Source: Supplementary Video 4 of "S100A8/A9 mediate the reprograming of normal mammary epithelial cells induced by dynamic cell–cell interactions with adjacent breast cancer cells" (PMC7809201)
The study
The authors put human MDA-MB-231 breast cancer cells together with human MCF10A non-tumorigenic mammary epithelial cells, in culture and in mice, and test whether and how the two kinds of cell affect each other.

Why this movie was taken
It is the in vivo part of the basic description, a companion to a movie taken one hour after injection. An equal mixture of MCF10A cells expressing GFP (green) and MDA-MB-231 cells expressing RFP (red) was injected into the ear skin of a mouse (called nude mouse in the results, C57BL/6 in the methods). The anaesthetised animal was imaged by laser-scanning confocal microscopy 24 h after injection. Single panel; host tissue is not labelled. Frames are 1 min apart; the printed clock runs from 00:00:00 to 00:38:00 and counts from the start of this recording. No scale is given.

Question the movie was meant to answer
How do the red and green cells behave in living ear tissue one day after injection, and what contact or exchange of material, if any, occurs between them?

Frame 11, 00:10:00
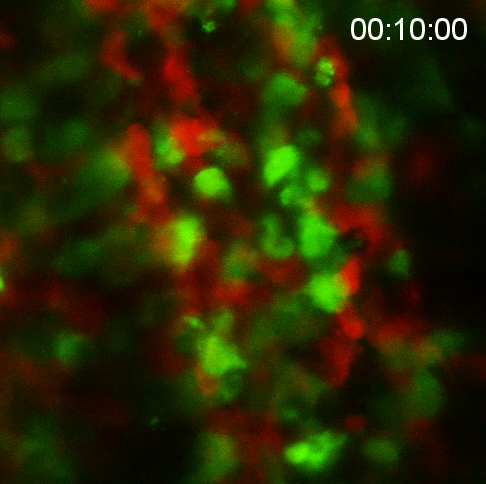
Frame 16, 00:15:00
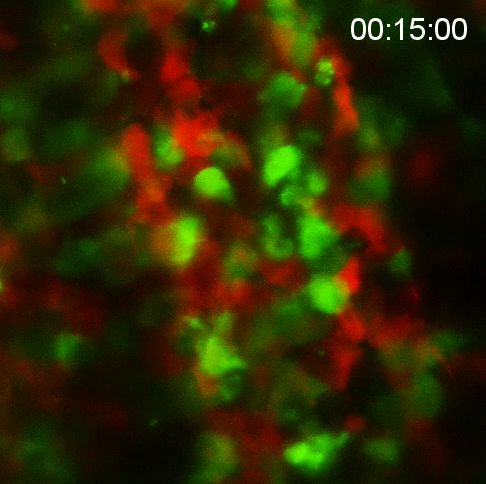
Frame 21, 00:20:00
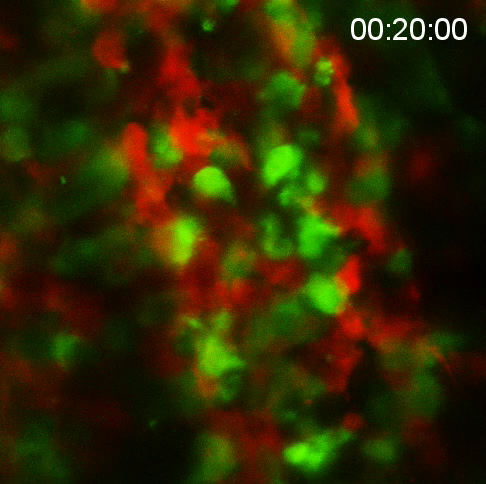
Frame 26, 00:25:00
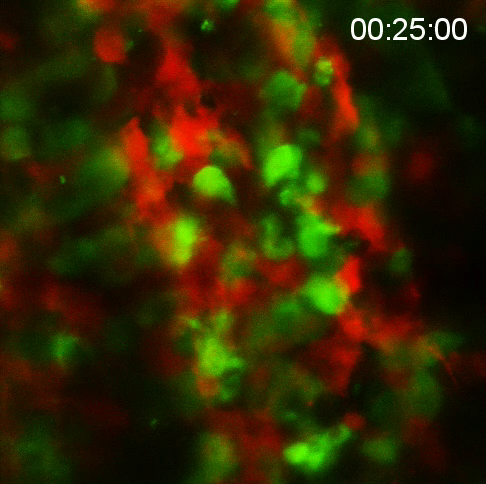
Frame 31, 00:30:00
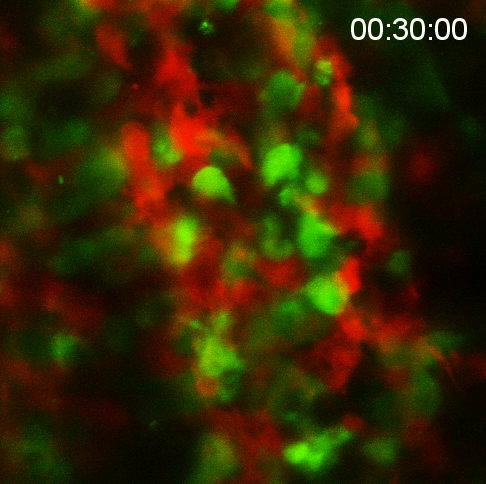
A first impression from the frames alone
An MCF10A cell reaches out and makes a lasting contact with a cancer cell. Seen: a pointed projection closes the gap by about frames 13-16 and its narrow arm stays against the cancer cell to the end, through later tissue shifts. Known: MCF10A is usually regarded as the cohesive partner and MDA-MB-231 as the invasive one. Inference: normal cells may probe or hold cancer cells, which could provide a route for exchange, although no material is seen to pass.

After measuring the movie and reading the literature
Green cell's arm meets a small red body
In one event in a living mouse ear, the arm of a normal breast cell appears to lengthen over about 15 minutes and stays beside a small red body, but the red body moves just as far to meet it, real touching and holding are untested in this single focal plane, and the paper already reports such contacts in general terms.

The deciding test, a z-stack showing membranes in touch, cannot be run on this single-plane film, and the test for holding came out against it. What remains is one event in one recording.

One day after MCF10A cells (green) and MDA-MB-231 cells (red) were mixed in mouse ear skin, a bright green cell forms a narrow arm that comes to lie against a small red body. The gap, about 17-23 pixels at the start, closes in frames 16-18 and stays closed to the end. The field is steady to half a pixel until frame 37. Green fills outward along the arm between frames 12 and 22, while the cell body and a green neighbour keep their brightness.

The first reader's wording needs narrowing. The green tip advances 7.5 pixels, but the red body moves 9.7 pixels towards it, partly before the arm's main growth. After contact they move together only weakly (correlations 0.12-0.54). The red body, about 20 pixels wide, may be a fragment or the cap of a cell. Nor is the arm shown to aim at red: 6 or 7 of 7 regions of green gain lie near red, but so does 55-68% of all bright green border.

Depth is the main rival. Red rises across the field and this body brightens more than almost all of it; two other green points appear in frames 6-12, also pointing right. A slanted arm rising into focus could fill in the same order. Against this, the arm's edges are as sharp at frames 10-12 as at 33-36 while its brightness doubles, and the red body's area does not grow. I put real extension at about 0.65 and a mainly axial cause at about 0.3.

No exchange is shown: the arm reddens, but it lies within the red body's blur and an uninvolved green neighbour reddens too.

The paper says contacts are more frequent at 24 h and prints this movie in Fig. 1g, where the arm can be seen but the arrow marks another spot. Its plot of contact frequency, Fig. S1d, could not be viewed. Fig. 2d shows many more filopodia on co-cultured MCF10A, so a protruding MCF10A cell is expected. The nearest other study opened, in 3D culture, shows cancer cells reaching normal cells and once normal cells drawn to cancer cells. What is left as new is a possible single in vivo example of MCF10A contributing its own arm to a contact. Cause, adhesion and generality are untested.

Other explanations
(1) Oblique arm and red body rising into the section, about 0.3 as main cause. For: brightening of the red body, field-wide red rise (mean 32 to 58), modest rise in mean-normalised green sharpness (18 to 20), other points appearing at frames 6-10 and 7-12, all pointing right. A tilted arm could also fill outward in order. Against: constant edge widths and constant red-body area, constant neighbour. (2) Passive tissue movement: can carry the red body, cannot make the arm; the green body moves about 0.5-1 px in x until late. (3) Overlap at different depths without contact: not excluded. (4) Undirected protrusion that meets red by chance in a red-rich field: not excluded, since red adjacency does not exceed chance clearly and another bright cell's tail grows into a dark gap by eye. (5) Drift or splice: rejected to frame 37; the last frames are disturbed.

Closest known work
Nearest other paper opened: PMC4221723 (selected passages), 3D time-lapse of MDA-MB-231 with MDCK: cancer-cell protrusions reach normal cells, and in one film MDCK cells are drawn to cancer cells; MDA-MB-231/MCF10A aggregates are shown. Same: normal-cancer approach, sometimes from the normal side. Differs: culture, mainly MDCK, groups rather than one MCF10A arm. PMC7809201 (source, opened): same movie; contacts at 24 h and filopodia on co-cultured MCF10A reported; this event and its initiator are not described. Abstract only: PMC7477119 (breast cancer cells tether to osteogenic cells; other partners), PMC8752856 (filamin in normal cells that extrude HRasV12 cells; sheets), PMC7810754 (neighbours' lamellipodia under dying cells; relevant if the red body is dying). Left as new: one possible in vivo example of MCF10A contributing its own process to such a contact.

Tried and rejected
Drift as cause. Blurred-to-sharp focusing of the arm: edge width constant. Holding by co-movement: not supported. Red transfer into the arm: not supported. Aim at red: my first impression by eye, 2 of 7 gain regions facing red, is replaced by the measured 6-7 of 7 within 8 px against 55-68% expected; not convincing either way. S3 as early control: confounded by fading. A first run of the direction test crashed and was repeated. Literature searches gave no closer in vivo report, but they cover open papers by title and abstract only.

